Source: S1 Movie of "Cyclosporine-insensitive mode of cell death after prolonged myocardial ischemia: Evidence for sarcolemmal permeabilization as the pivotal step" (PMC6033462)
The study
The authors use confocal microscopy of isolated, Langendorff-perfused rabbit hearts to follow mitochondrial membrane potential and sarcolemmal integrity in individual ventricular myocytes during 60-80 min of global no-flow ischemia and then reperfusion.

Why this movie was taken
It covers the ischemic phase, before reperfusion. The posterior left ventricular surface is imaged through a coverslip, at 37°C, with pacing at a 300 ms cycle. Motion is normally suppressed with the uncoupler BDM; the exact treatment group of this heart is not stated. Single merged panel: green is TMRM, a dye retained according to mitochondrial membrane potential; orange is YO-PRO1, a normally cell-impermeable nucleic acid dye that becomes bright on entering permeabilized cells. 30 frames; no clock or scale bar is printed and the frame interval is not given. The field is probably 450 µm wide (conventional scan mode), but this is not confirmed.

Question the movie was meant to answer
What, if anything, happens to the TMRM and YO-PRO1 signals in the myocytes while flow is stopped, and how is it distributed across cells and time?

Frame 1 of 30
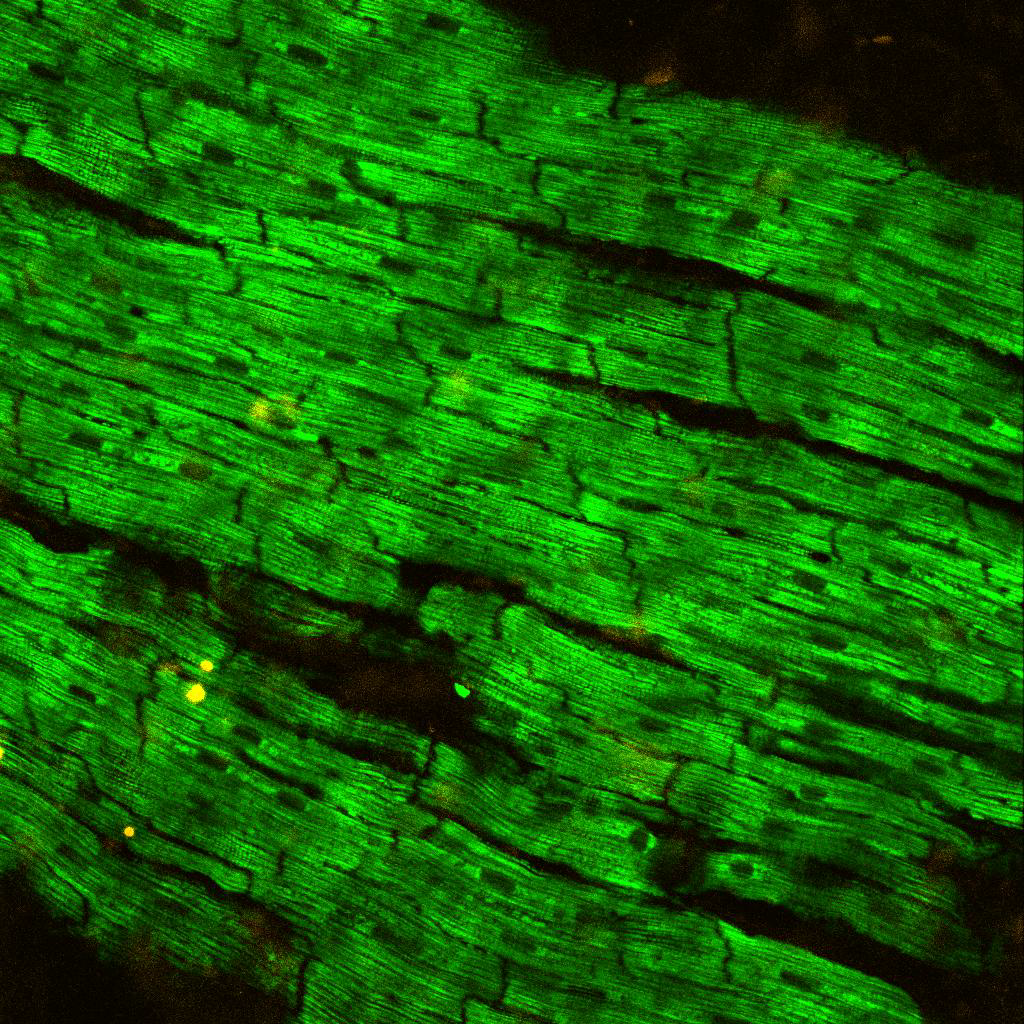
This is a sheet of left ventricular myocytes just under the heart's surface, in branching strands. The cells abut end to end at intercalated discs, seen as stepped, TMRM-free lines across the strands, which in working muscle carry force and, through gap junctions, current. Their mitochondria lie packed in rows between the myofibrils, so TMRM draws lengthwise striations, while nuclei stand out as dark ovals. The dark clefts between strands are probably interstitial and vascular space.

Normally, respiration pumps protons out of the matrix, and the resulting membrane potential both drives ATP synthesis and holds TMRM inside. Stopping flow removes oxygen and lets metabolites accumulate. From other work, the ATP synthase can then run backwards, spending glycolytic ATP to prop up the potential for a while. The experiment asks when that support fails, whether cells fail together or individually, and whether the sarcolemma then becomes permeable.

At this point essentially all in-focus myocytes are energised: TMRM fills them, with modest cell-to-cell differences that may partly reflect depth. Their nuclei exclude YO-PRO1, so their membranes are intact. The few compact YO-PRO1-bright spots are too small and round for whole myocytes and are probably damaged non-myocyte cells or debris; the diffuse, faint patches remain unexplained. This frame alone cannot show how long flow has been stopped.

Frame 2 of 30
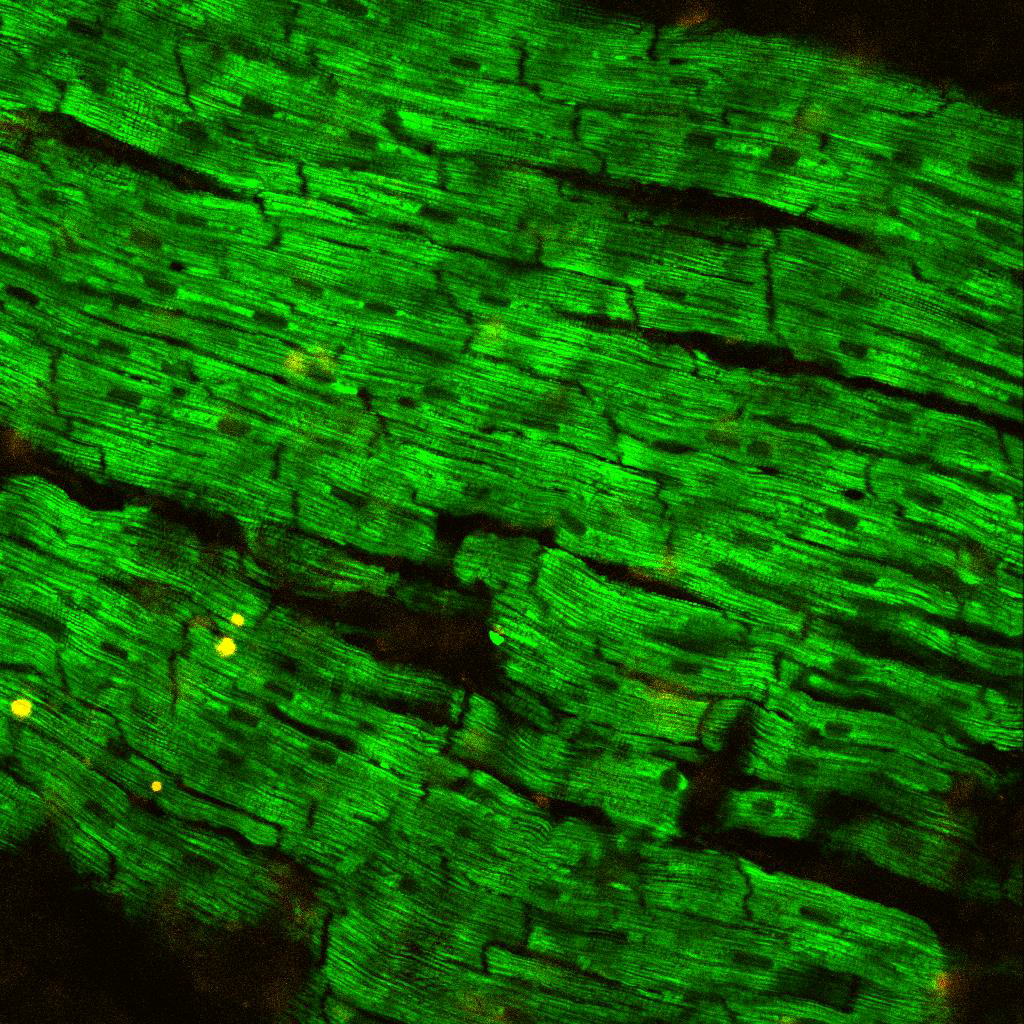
The myocytes are still holding their mitochondrial potential. The same cells can be matched by their intercalated discs, each keeps its TMRM-filled mitochondrial rows, the overall TMRM level is unchanged, and no cell drops out. What sustains the potential can't be read here: it could be residual respiration or, later, reverse ATP synthase activity.

The myocardium itself has moved as a sheet, by slightly different amounts in different regions, and a dark wedge widens obliquely across the right-hand strands. Along the fibres the tissue is only about 1.5% shorter, too little by itself to tell muscle shortening from the wall settling as perfusion pressure is lost.

The sarcolemma still excludes YO-PRO1, since myocyte nuclei remain dark. The bright YO-PRO1 spots moved with the tissue, so they are probably lodged in it or attached to it rather than free debris. The one on the left that appears new was already partly visible at the edge of the field, so it isn't a fresh permeabilisation.

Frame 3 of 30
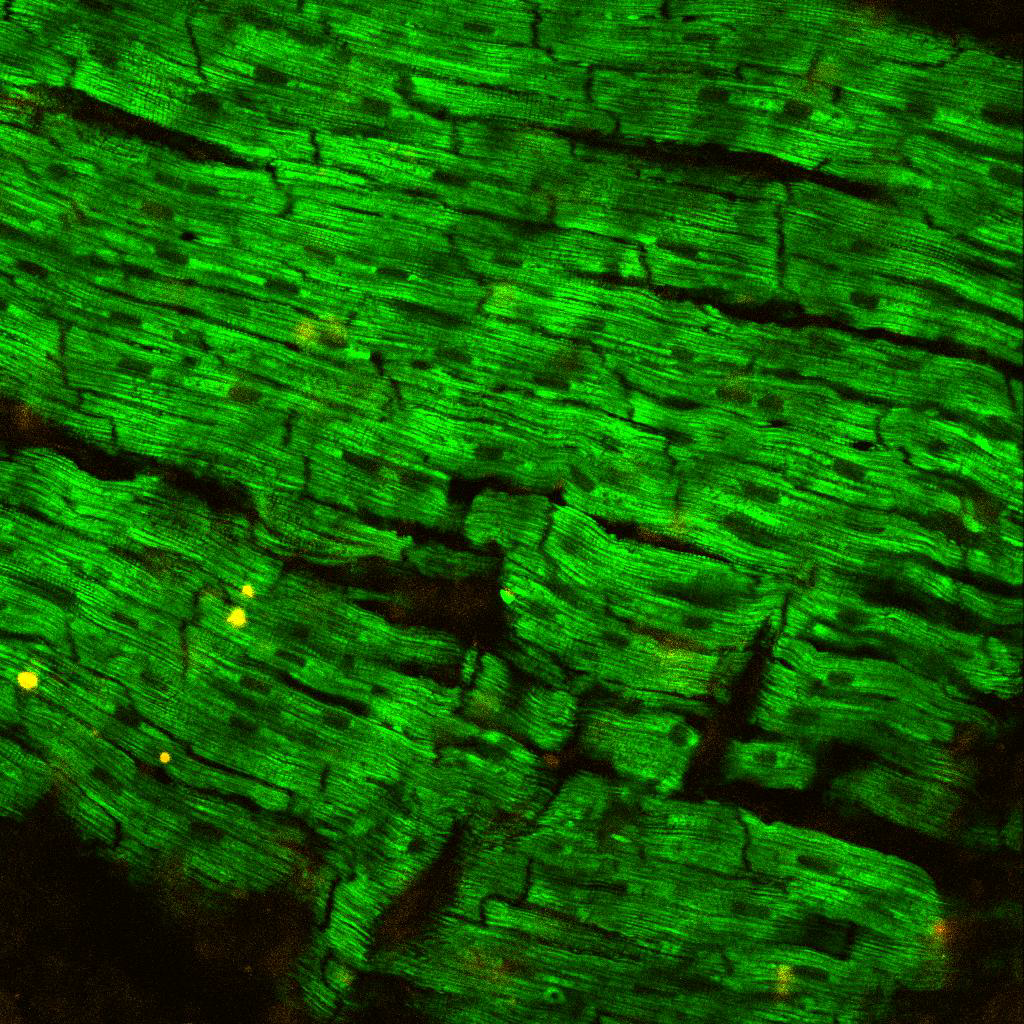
The myocardium is shortening along its fibres while its myocytes stay energised and sealed. YO-PRO1-bright bodies attached at the two ends of the lower strands come about 2.5% closer in this interval, the right side of the sheet moves differently from the left, and mitochondrial rows on the right begin to wave.

Dark clefts now flank the block-like myocytes, and another appears between the lower strands. They run obliquely across several strands rather than along them, and they open while the tissue on either side draws together, so the cells aren't being pulled apart. A surface layer pushed from its ends would crease in this way, and the optical section would then cut the grooves; a section reaching existing interstitial space could add to it. What is doing the shortening can't be seen yet.

The cells bordering the clefts retain TMRM and exclude YO-PRO1, which argues against tearing or death there. TMRM holds close to its starting level, nuclei remain dark, the bright YO-PRO1 spots moved with the myocardium, and no new permeabilised myocyte appears.

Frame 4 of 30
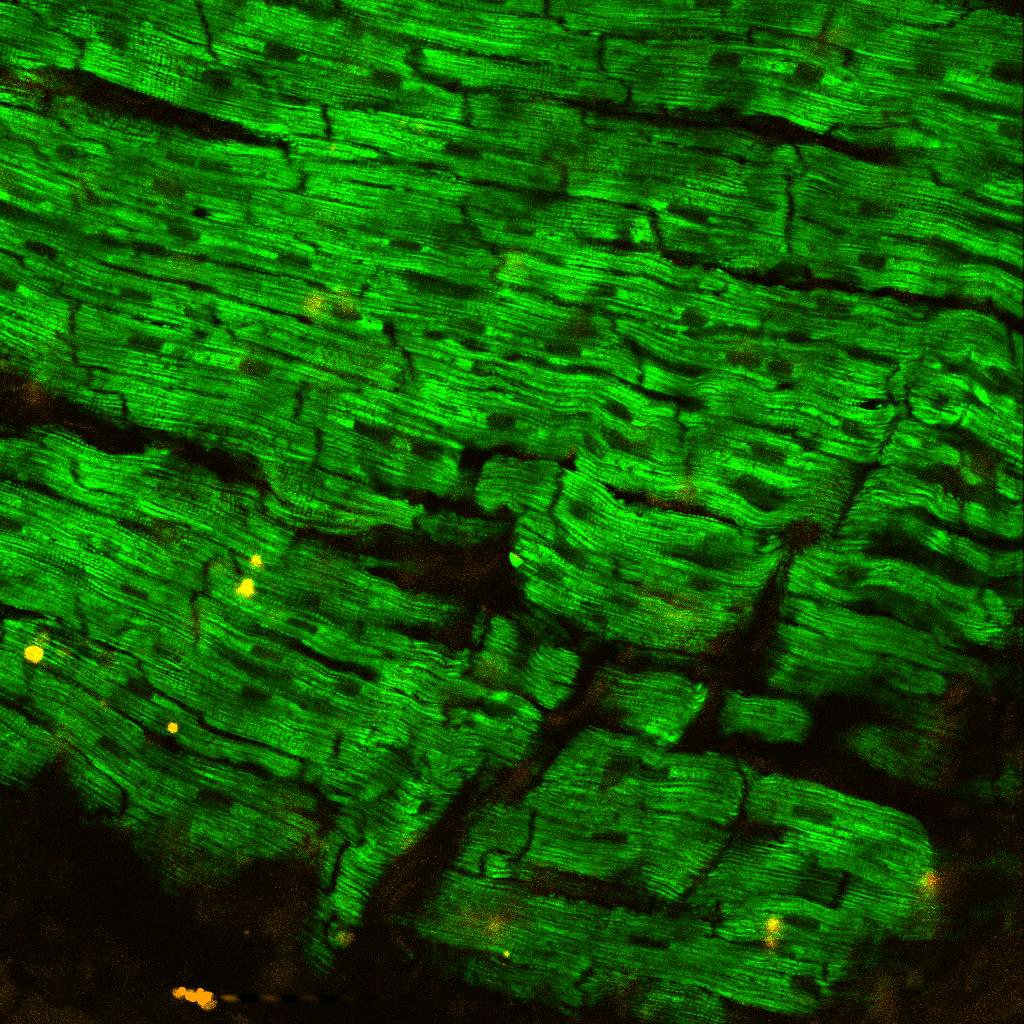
The sheet keeps shortening along its fibres, and its surface myocytes begin to buckle. Bodies attached to opposite ends of the lower strands come about another 4% closer, the lower strand slides toward the upper myocardium, and the mitochondrial rows on the right now run in clear waves.

Clefts join into a nearly continuous oblique crease across the strands, while the gap between the two block-like myocytes narrows. That pattern fits a layer folding under end-to-end compression better than myocytes retracting from one another, although some change of plane also contributes, since round nuclear profiles fade from view. Local mechanical separation can't be excluded.

The myocytes remain energised and sealed: TMRM still fills their mitochondrial rows with no cell-wide loss, and their nuclei still exclude YO-PRO1. So the deformation begins without visible depolarisation in these cells.

The new YO-PRO1-bright cluster beyond the tissue edge came into view with this shift. A tiny new spot in the lower strand is too small for a myocyte nucleus; it may be debris or part of a damaged interstitial cell newly in focus.

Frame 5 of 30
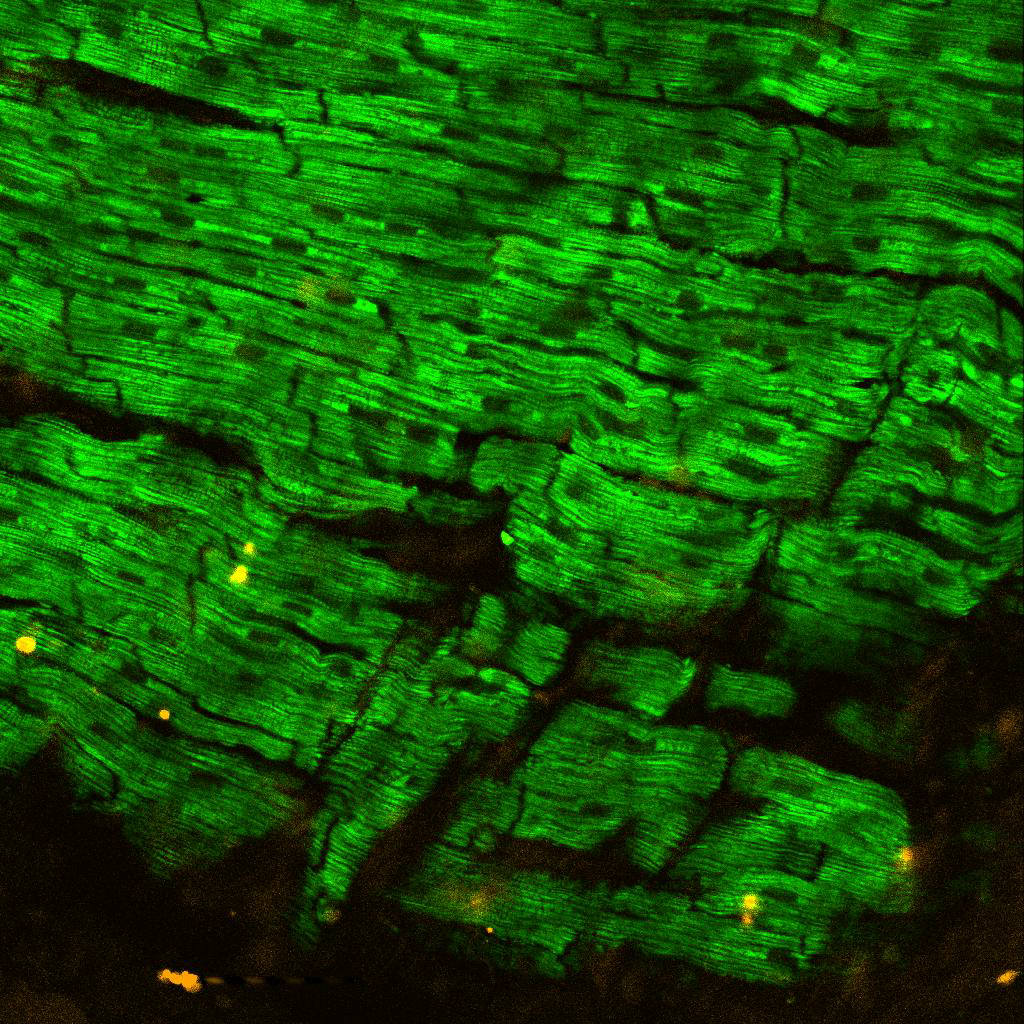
Shortening continues, and the surface layer folds further. Attached landmarks in the lower strands come about another 3% closer along the fibres, bringing them roughly 8% closer than three frames earlier. The waves in the right-hand rows deepen, and the oblique crease becomes sharper. This is a steady approach of tissue on both sides, not just tilt: tilt large enough to foreshorten the sheet this much would carry most of it out of the section.

One patch dims: the lower margin of the right-hand strand, beside the crease. Its mitochondrial striations blur and its edge becomes diffuse, which suggests that these cells are leaving the optical section as the layer folds. Local depolarisation can't be excluded, but there is no sharp loss confined to one whole cell.

The myocytes still hold their mitochondrial potential and exclude YO-PRO1: matched cells keep TMRM-filled rows and their nuclei stay dark. The YO-PRO1-bright body beyond the right tissue margin lies at the field's edge and probably drifted in.

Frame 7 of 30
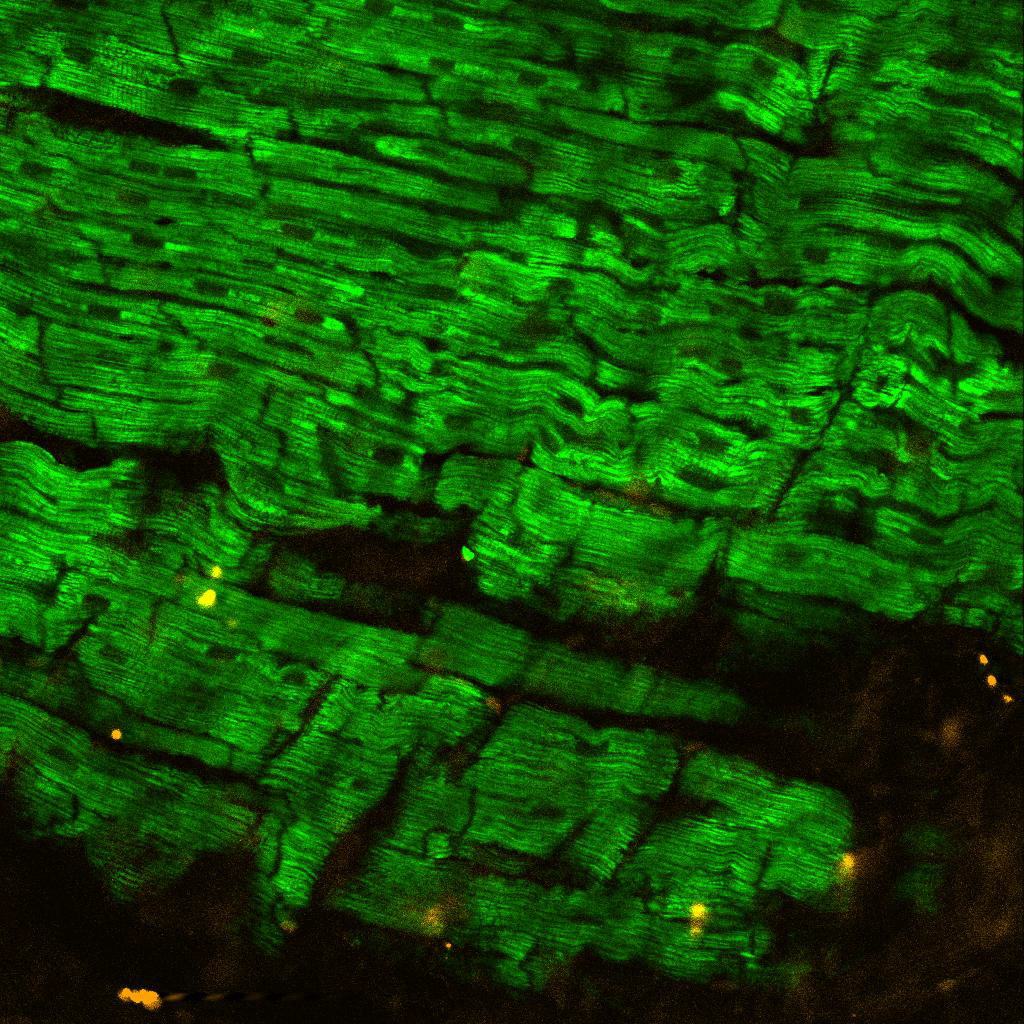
The myocardium has gone on shortening, and its surface myocytes buckle instead of shortening themselves. Attached landmarks in the lower strands come about another 4% closer, roughly 12% since frame 2, with no change in tissue width. Yet the cross-banding of the wavy cells keeps almost its original repeat, just under 2 µm if the field is 450 µm wide. These cells are therefore bent passively by muscle that shortens elsewhere, probably just beneath them. Elsewhere, wavy fibres are often found beside strongly contracted muscle (PMC12325465). Without flow, rigor contracture from ATP shortage is a likely cause; calcium-driven contraction or elastic recoil remains possible, and force isn't measured.

The separate cell blocks beside the large cleft become parts of one continuous TMRM-filled strand with faint junction lines. Cells can't grow together, so the section has also reached another level, where they were already joined. This strengthens the case against tearing.

TMRM dims a few per cent but is lost from no whole cell, and myocyte nuclei remain dark. The YO-PRO1 spots newly seen beyond the right tissue margin entered from the field's edge.

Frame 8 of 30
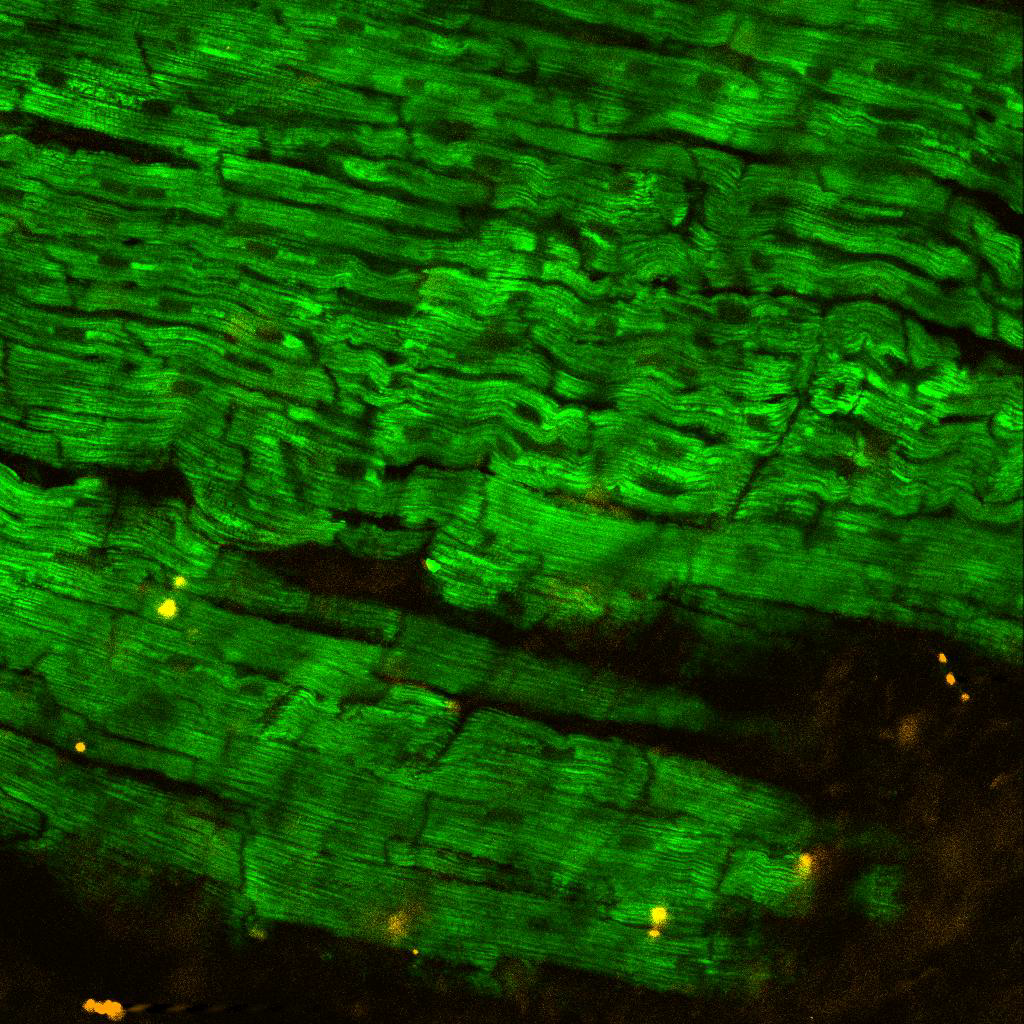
The shortening is slowing, and the wall keeps moving through the optical section. In the lower strand, the broad oblique clefts largely disappear and nearly continuous, TMRM-filled mitochondrial rows take their place. Yet the YO-PRO1-bright bodies lodged on either side of those clefts come only about 1% closer, so the gaps weren't closed by pushing cells together. The section has more likely passed below the creased surface layer to a depth where neighbouring myocytes are joined. The clefts' disappearance without any loss of TMRM or YO-PRO1 entry is further evidence against torn cells.

Mitochondrial rows also run straighter across much of the lower strand, while the central and upper right cells stay wavy. This supports a buckled sheet lying over straighter muscle. As the tissue has shortened without narrowing, the wall has probably thickened, which could itself carry deeper cells into the section.

One diffuse TMRM-poor patch in the lower strand has no cell-shaped border, so it's more likely a depth effect than one myocyte depolarising. Myocyte nuclei still exclude YO-PRO1.

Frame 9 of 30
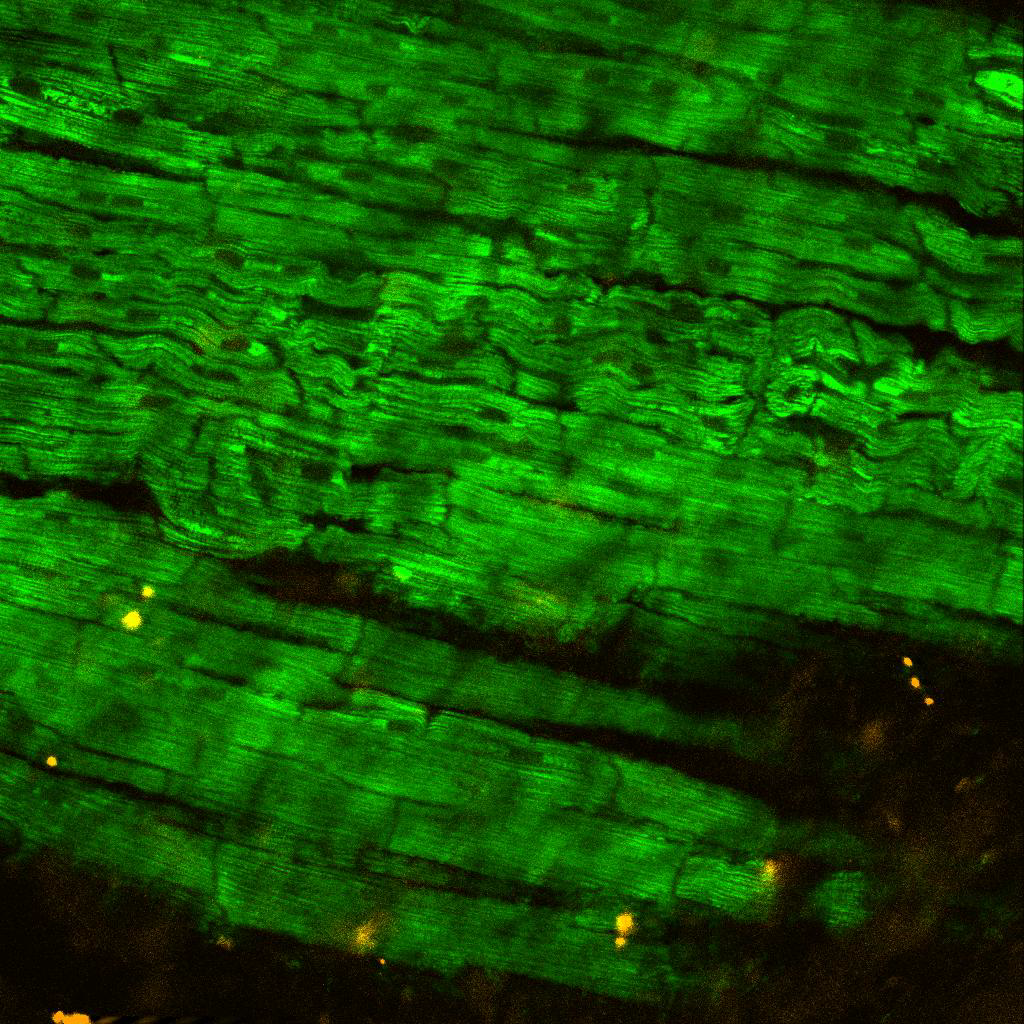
The myocytes remain polarised and sealed, and the buckled layer is being left behind as the section reaches straight muscle. In the middle of the sheet, wavy mitochondrial rows and the block beside the large cleft give way to straight, continuous rows, and the lower part of the oblique cleft is filled by TMRM-loaded myocytes. If the buckled cells had been stretched straight, landmarks along them should have spread apart. Instead, those in the lower strand keep their spacing, and the field as a whole still shortens by about 1%. So depth and shortening aren't rival explanations: the layer that buckles lies over one that stays straight while the tissue shortens.

Buckling persists elsewhere: at the left of the large cleft, rows curve around a more distinct fold.

A compact, intensely TMRM-bright body at the upper right margin was carried in from outside the field, so it doesn't show a cell hyperpolarising; its identity is unclear.

Myocyte nuclei still exclude YO-PRO1, and the bright spots only drift with the tissue.

